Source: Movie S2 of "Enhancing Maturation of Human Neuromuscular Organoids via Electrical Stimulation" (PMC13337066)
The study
The authors grow neuromuscular organoids (NMOs) from human iPSC-derived neuromesodermal progenitors. Each NMO self-organises into a spinal cord neural region and a skeletal muscle region. They apply electrical pulse stimulation and test what it does to the organoids. Earlier work showed that NMOs can contract spontaneously from about day 50.

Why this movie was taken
It belongs to the step in which pulse settings were screened on day 65 NMOs. These are NMOs from the KOLF2.1J iPSC line, filmed during stimulation. The caption gives 10 V, 10 ms, 1 Hz; the main text cites this movie for 0.5 Hz, so the frequency is uncertain. Single brightfield-type view with several whole organoids; no fluorescent marker. Scale bar 1 mm. The frame interval, and whether pulses run throughout, are not stated; many frames in the file are repeats. No label says which part of each organoid is neural or muscle.

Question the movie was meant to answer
Do the organoids move or change shape during the pulses, and if so, where, when, and how do they compare with one another?

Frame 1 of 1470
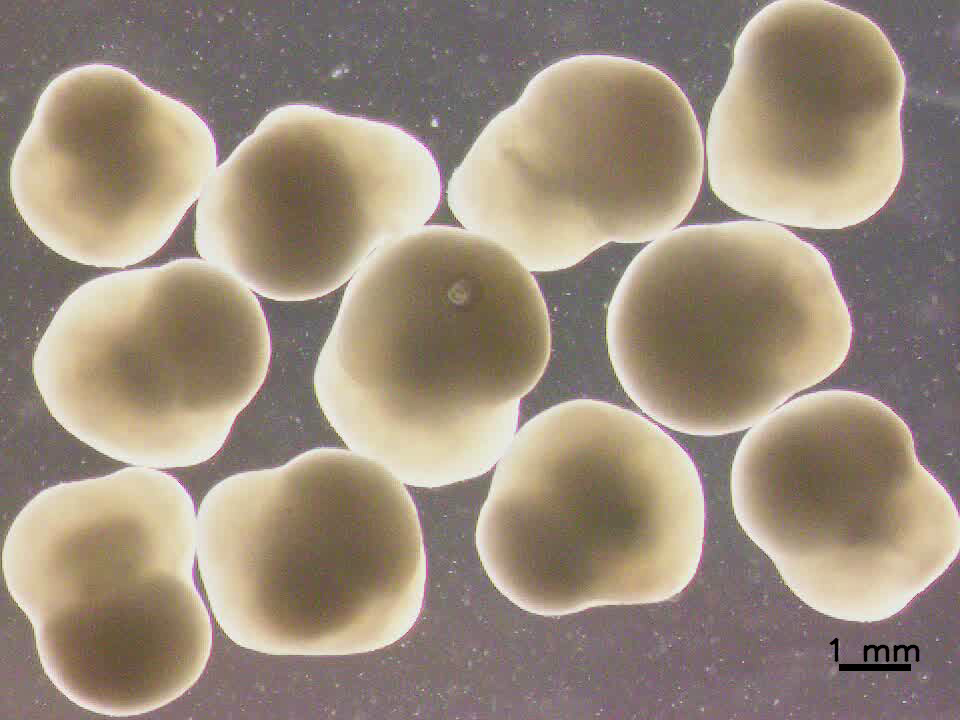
Eleven day 65 neuromuscular organoids, each roughly 3 mm across, lie together in the dish, each built from neuromesodermal progenitors that can produce both spinal cord neurons and skeletal muscle. Most have kept the two-part body plan that this self-organisation predicts: a rounded, optically dense lobe joined to a more translucent one, sometimes with a waist between them. These are probably the neural and muscle regions, but transmitted light reports only thickness and density, so I would not assign either identity from it.

In a working organoid, motor neurons release acetylcholine onto muscle fibres, whose depolarisation frees calcium from the sarcoplasmic reticulum and drives actomyosin shortening. A 10 ms pulse could enter this chain at the motor axons or depolarise the fibres directly, and movement alone would not tell these apart. The experiment asks whether the tissue follows the pulses; NMOs can also contract spontaneously from about day 50, so timing matters.

For now the organoids have smooth, intact borders and show no obvious breakdown, although one frame cannot reveal whether any is already shortened. Lobe proportions vary widely, so the amount and orientation of muscle probably do too, and responses may be unequal. Several organoids touch, so a contracting one could passively push its neighbour.

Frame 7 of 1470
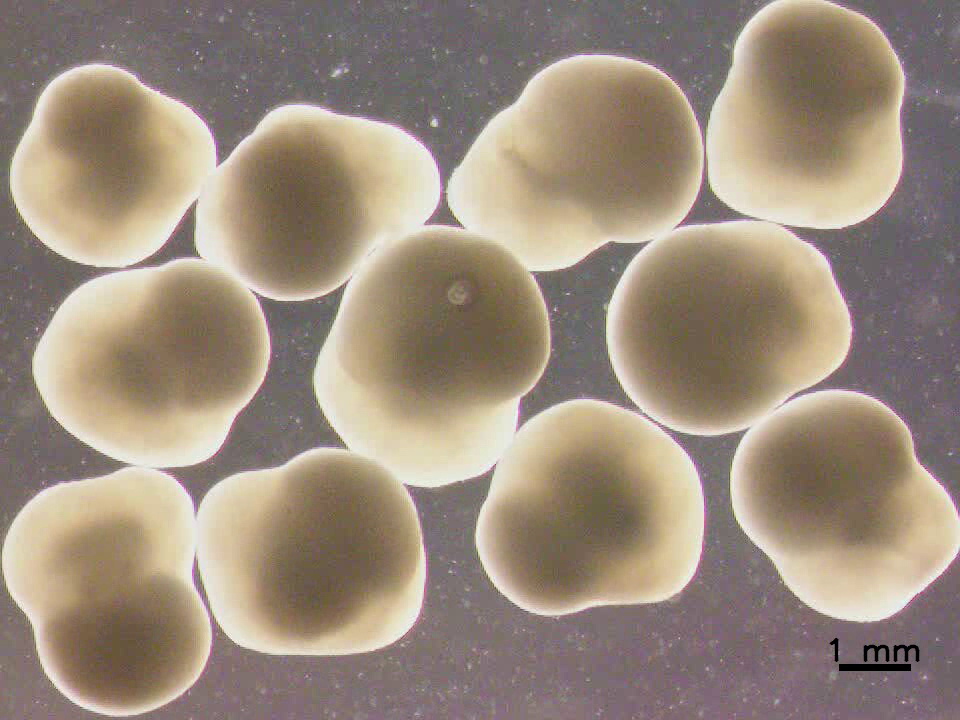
The organoids stay at rest over this short stretch. Each keeps its outline, its waist and its contacts with neighbours, and the boundary between denser and more translucent tissue does not shorten or bulge. Borders jitter by less than about 0.01 mm, and much of that is shared by separate organoids, as camera vibration would produce, so it gives no sign of contraction.

A twitch strong enough to deform a whole organoid needs many muscle fibres to shorten together, pulling on tissue that is soft but millimetres thick. Nothing here shows that degree of coordination, although a few fibres could be active deep inside without moving the surface. Because neither the pulse times nor the frame interval is known, this quiet period could fall between pulses or before the first one. It serves as a resting baseline, not as evidence that the tissue fails to respond.

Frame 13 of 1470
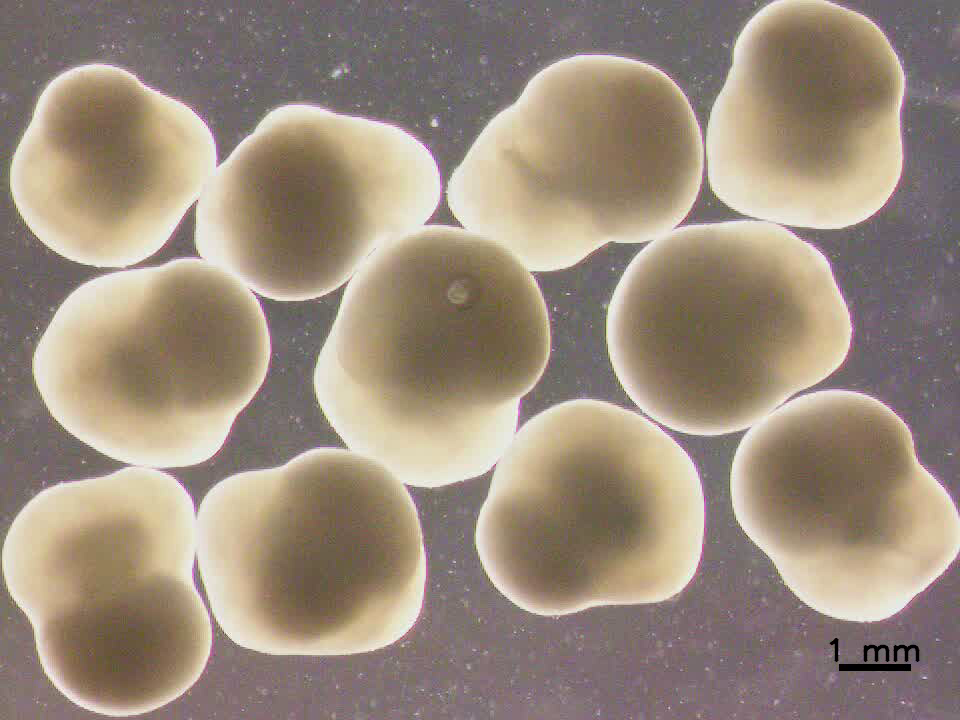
The organoids remain at rest, with all eleven keeping their outlines, waists and points of contact, and no lobe shortening, bulging or pushing on a neighbour. A twitch would appear as a quick shift of a border followed by a slower return, as calcium is pumped back into the sarcoplasmic reticulum and the stretched tissue recoils. Neither phase is visible in any organoid, including the one nearest the scale bar.

The baseline is now slightly longer, but it still cannot separate tissue waiting for a pulse from tissue that receives a pulse without enough fibres shortening together to move its surface. Because many frames in the file are repeats, this interval may also cover very little real time.

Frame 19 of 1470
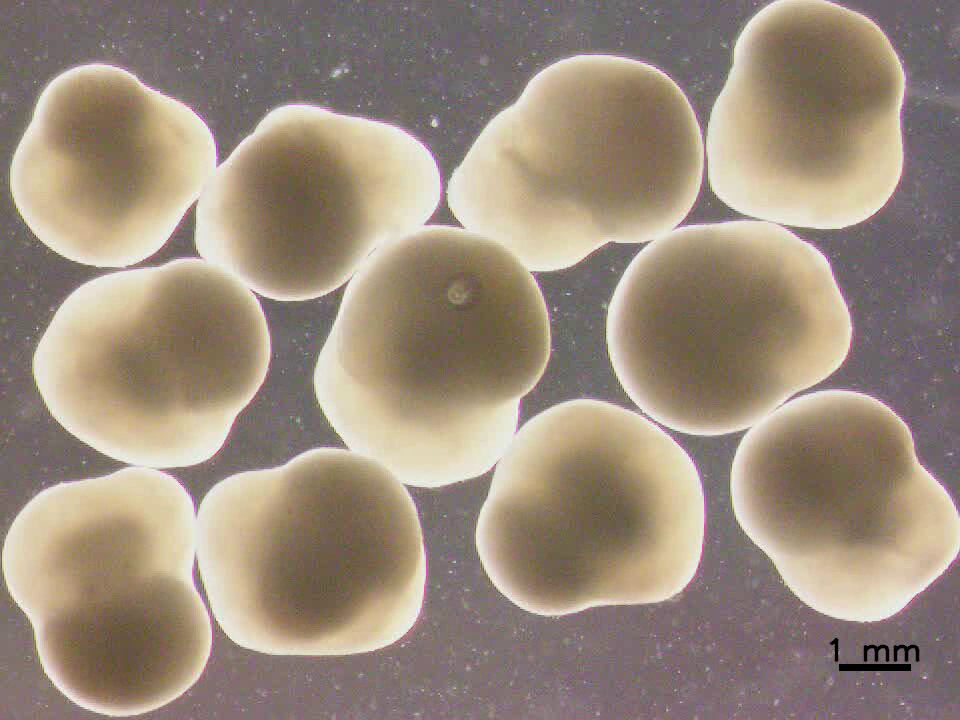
The organoids stay at rest, including the two near the middle of the group that touch each other. Their outlines, the notch between their lobes and their point of contact all hold, with no lobe shortening and then recovering. Slight differences in shading inside the dense tissue come without any movement of the borders, so they are no larger than image noise and do not indicate fibres thickening or sliding.

The lack of slow creep also suggests that the muscle is not building up a sustained contracture over this stretch, in which cytosolic calcium would stay high and keep cross-bridges cycling. Steady tension that was already present would be invisible, however, because a balanced pull leaves the shape unchanged. Whether a pulse has yet reached these organoids remains unknown, so this only extends the resting baseline.

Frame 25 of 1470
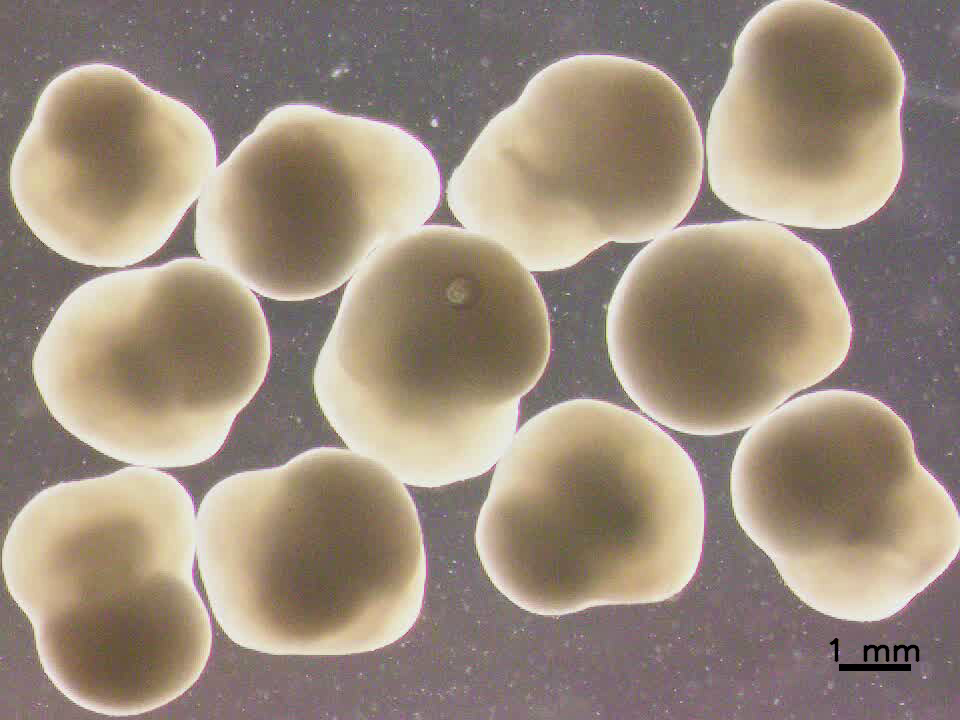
The organoids are still at rest. The most scrutinised one this time, the broad organoid in the lower middle that touches the large central one, keeps its width, its shallow indentation and its contact, and the other ten hold their outlines too. Its dense interior shifts slightly in shading, but the border does not follow. Muscle shortening at nearly constant volume should bulge in one direction as it narrows in another, so this is not evidence of contraction.

All the organoids share one bath, so a pulse that reached them and recruited many fibres would probably move several at nearly the same moment, whereas spontaneous activity need not be synchronised between separate organoids. Neither pattern has appeared so far. That comparison will be useful if movement begins, but unequal fibre orientation or maturity could still make some organoids fail to respond to a shared pulse.

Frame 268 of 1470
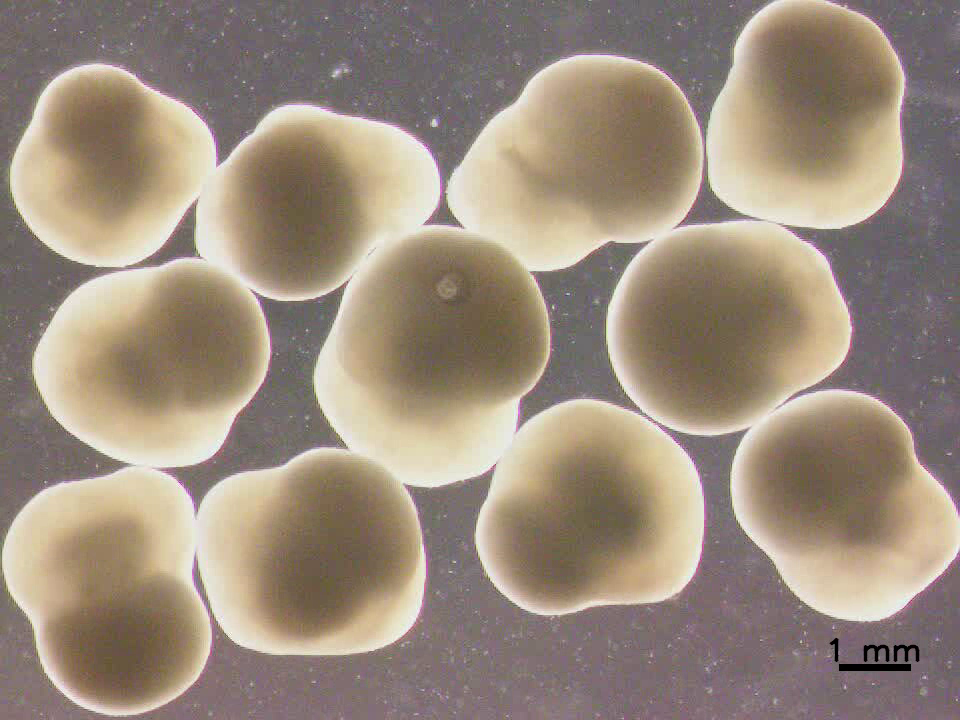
The organoids have stayed at rest through this whole, much longer stretch. All eleven outlines hold to within a few thousandths of a millimetre apart from shared camera jitter, with no shift and recovery in any of them, so the baseline contains neither a spontaneous whole-organoid contraction nor a response to a pulse. Their muscle has built up no contracture and the tissue has not been reshaped.

NMOs of this age can contract spontaneously, so the quiet is informative: any spontaneous bouts are rarer than this window, or too small to move the surface. It fits pulses that have not yet begun, although pulses too weak to recruit enough fibres would look the same.

A small round body over the dense lobe of the central organoid has drifted by about 0.15 mm at a steady pace, while the lobe's border and its boundary with the translucent tissue have not moved with it. It is probably loose material carried slowly by the medium above the tissue.

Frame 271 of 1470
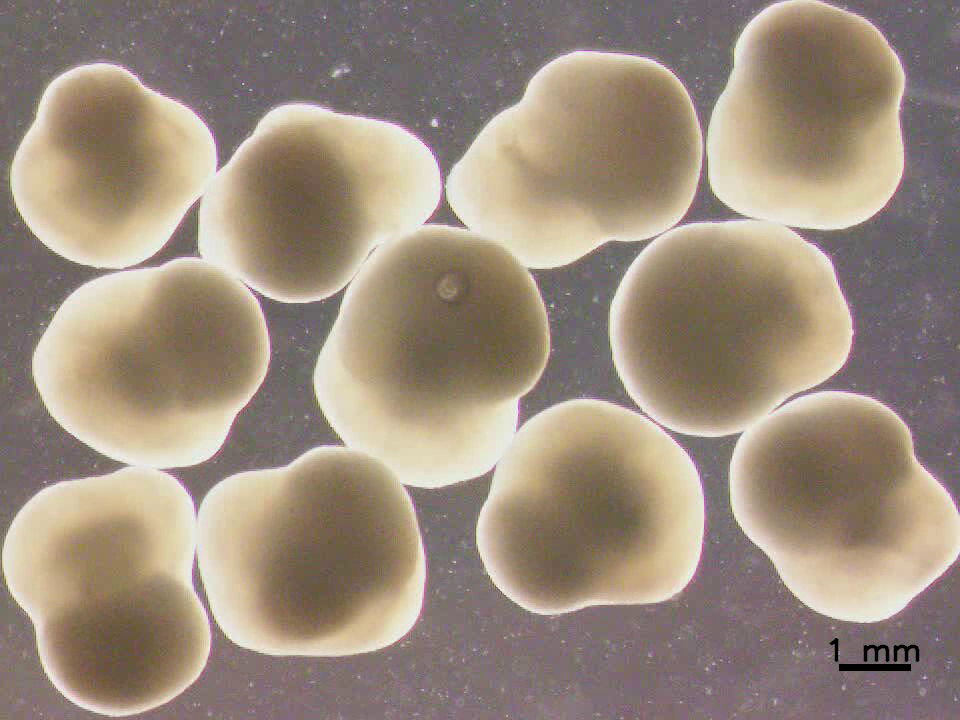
All eleven organoids suddenly move within the same few frames, which fits muscle in separate organoids being recruited together by a shared pulse. The upper central organoid shifts most, by about 0.04 mm, and its dense lobe changes from a smooth dome to a flatter, more angular crown. The large round organoid below and beside it draws in its free side by about 0.035 mm while its opposite side moves outward by less than half of that, so it narrows slightly. The others shift by about 0.005 to 0.02 mm in different directions, while debris on the dish stays put, arguing against camera drift.

A change of shape points to internal shortening rather than simple sliding, although contacting neighbours could be partly pushed. One fluid current would also be expected to carry the organoids the same way and to jerk the loose body over the central organoid, which does not jump. The unequal deformations probably reflect differences in muscle amount and fibre alignment. Motor axon and direct fibre activation still cannot be separated. Recovery has yet to be seen; a twitch should relax, and pulse-locked twitches should recur.

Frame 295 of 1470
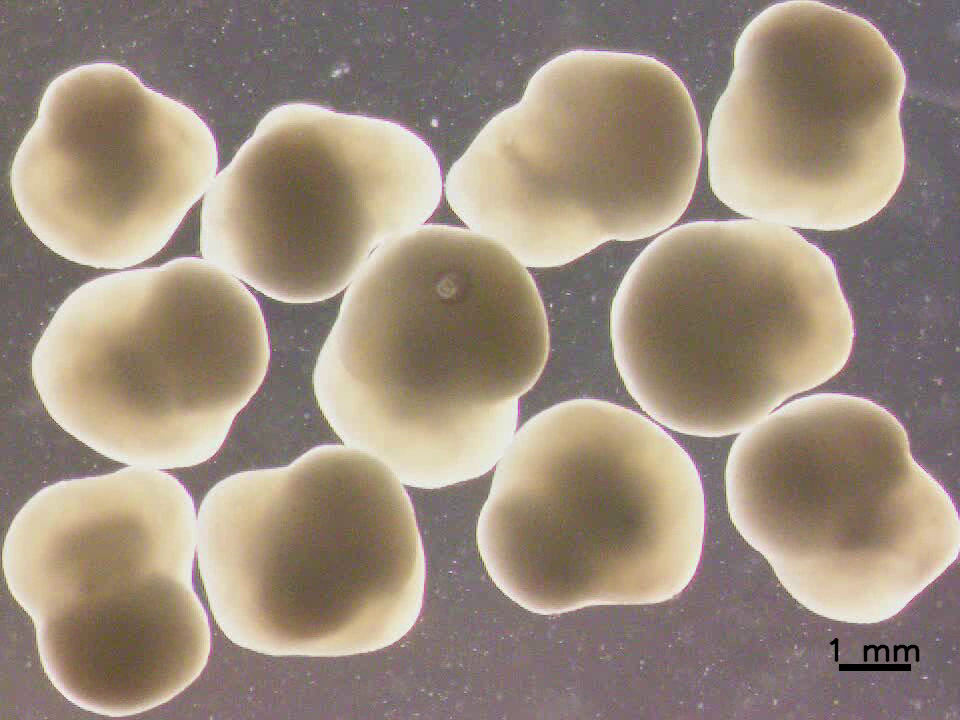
The organoids complete a first twitch, relax only partly, and are recruited again at the end of this interval. Movement away from rest continues to about frame 283; the upper central organoid reaches roughly 0.06 mm, shortening across one axis by about 0.09 mm while widening across another by a similar amount. Such a paired change is what shortening muscle in tissue of nearly constant volume should give, and sliding or recoil would not. Most outlines then drift back more slowly, but still keep about two thirds to nine tenths of their displacement at frame 292. By frame 295 all move quickly outward again, about 24 frames after the first onset.

The fast rise and slow return fit calcium release followed by its gradual reuptake and elastic recoil. A second shared onset makes a common pulse more likely than chance. The crown of the upper central organoid stays flat, probably because relaxation is incomplete when the next stimulus arrives, although a slight roll could contribute. The organoid nearest the scale bar shifts about 0.06 mm and does not relax with the rest, so its neighbour is probably pushing it.

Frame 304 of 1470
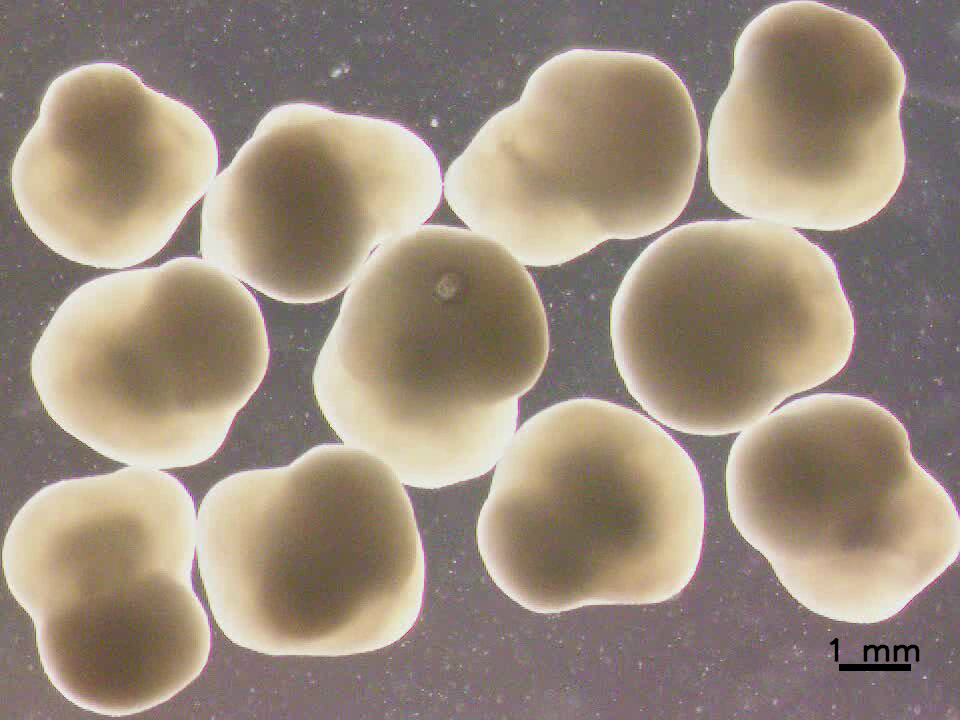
The organoids are near the peak of their second shared contraction. From frame 295 the upper central organoid moves another 0.015 mm or so, to nearly 0.08 mm from rest, which exceeds its first peak; the large round organoid beside it also goes slightly beyond its first displacement. A second response that starts before the first has relaxed, and climbs higher, is what partly summed twitches would produce: some calcium, tension or stretch remains when the next release arrives.

The two organoids move in different directions, the upper central one away from the organoid nearest the scale bar and the round one mostly in from its free side, so they are not being carried by one current. The flatter crown persists because the tissue is still displaced, and it therefore says little about whether the shape is permanent. Neighbour contact still contributes, since these organoids touch.

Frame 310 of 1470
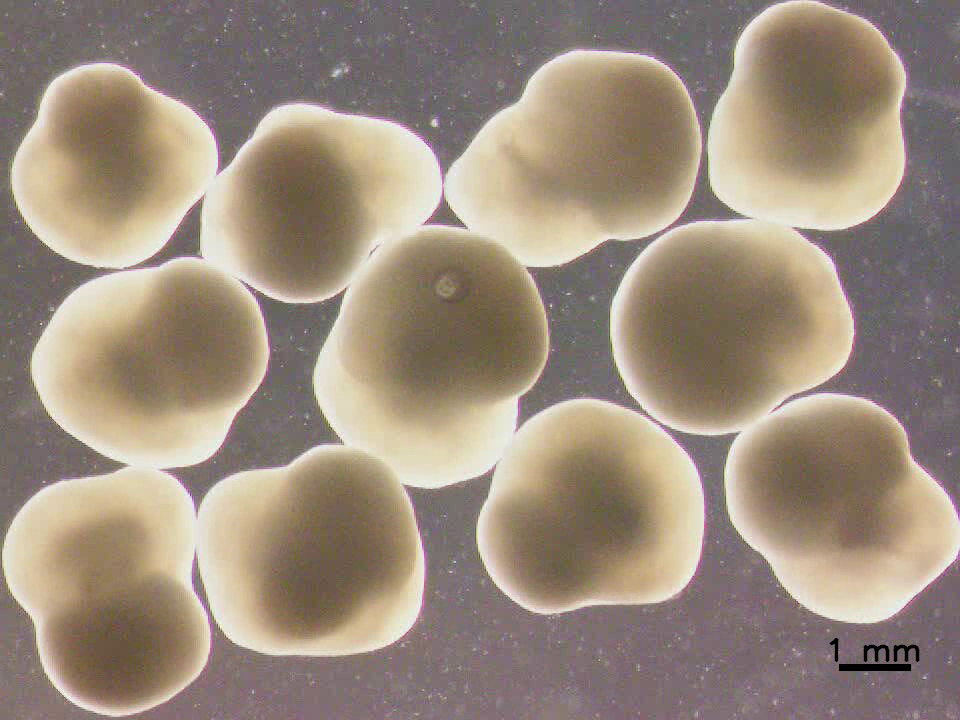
The organoids begin to relax from the second contraction. Over these few frames the upper central organoid moves about 0.01 mm back toward its resting position, and most others start to ease back. The slope is gentler than the onset, as expected when force falls with calcium reuptake and cross-bridge detachment rather than being switched on by a near-simultaneous release.

The organoid nearest the scale bar does the opposite: the free side of its dense lobe edges outward by about 0.015 mm while its neighbours ease back. Its body moves with it and little narrowing accompanies this, so the movement is mostly displacement. Contact with the round organoid probably couples the two, and its own twitch and the push it receives cannot be separated from one border.

No organoid has yet reached its resting outline. Incomplete relaxation remains the simplest explanation, with a small permanent change of position still possible.

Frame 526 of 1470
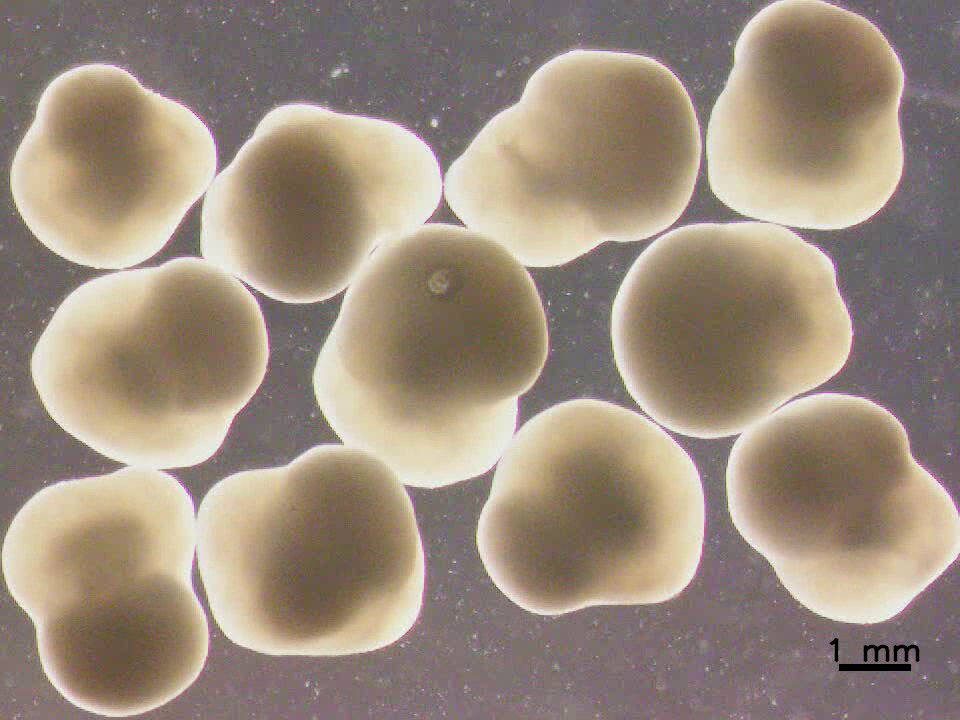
The organoids twitch together at a fixed interval through this longer stretch: nine further shared contractions, about 24 frames apart, each with a quick rise and a slower relaxation. All eleven join in, with the fast rise falling at the same point of every cycle despite different directions and sizes of movement. Separate organoids have no neural link that could synchronise them so regularly, so a shared electrical drive is the likely cause, although pulse times are not marked.

The upper central organoid responds most. In an average early cycle it shortens about 0.035 mm across one axis and widens about 0.045 mm across another, then recovers most of this, so muscle is deforming it. The middle-left organoid moves least. None returns fully to rest between beats, as expected when the next stimulus arrives before relaxation ends; frame 526 falls in such a relaxation.

Resting positions also creep. The upper-left organoid shifts by nearly 0.02 mm around frame 485 and twitches in a different direction afterwards, probably after settling into a new contact. The loose body over the central organoid drifts a further 0.12 mm without following the beat, so the medium is not being pulsed strongly. Borders and lobes stay intact.

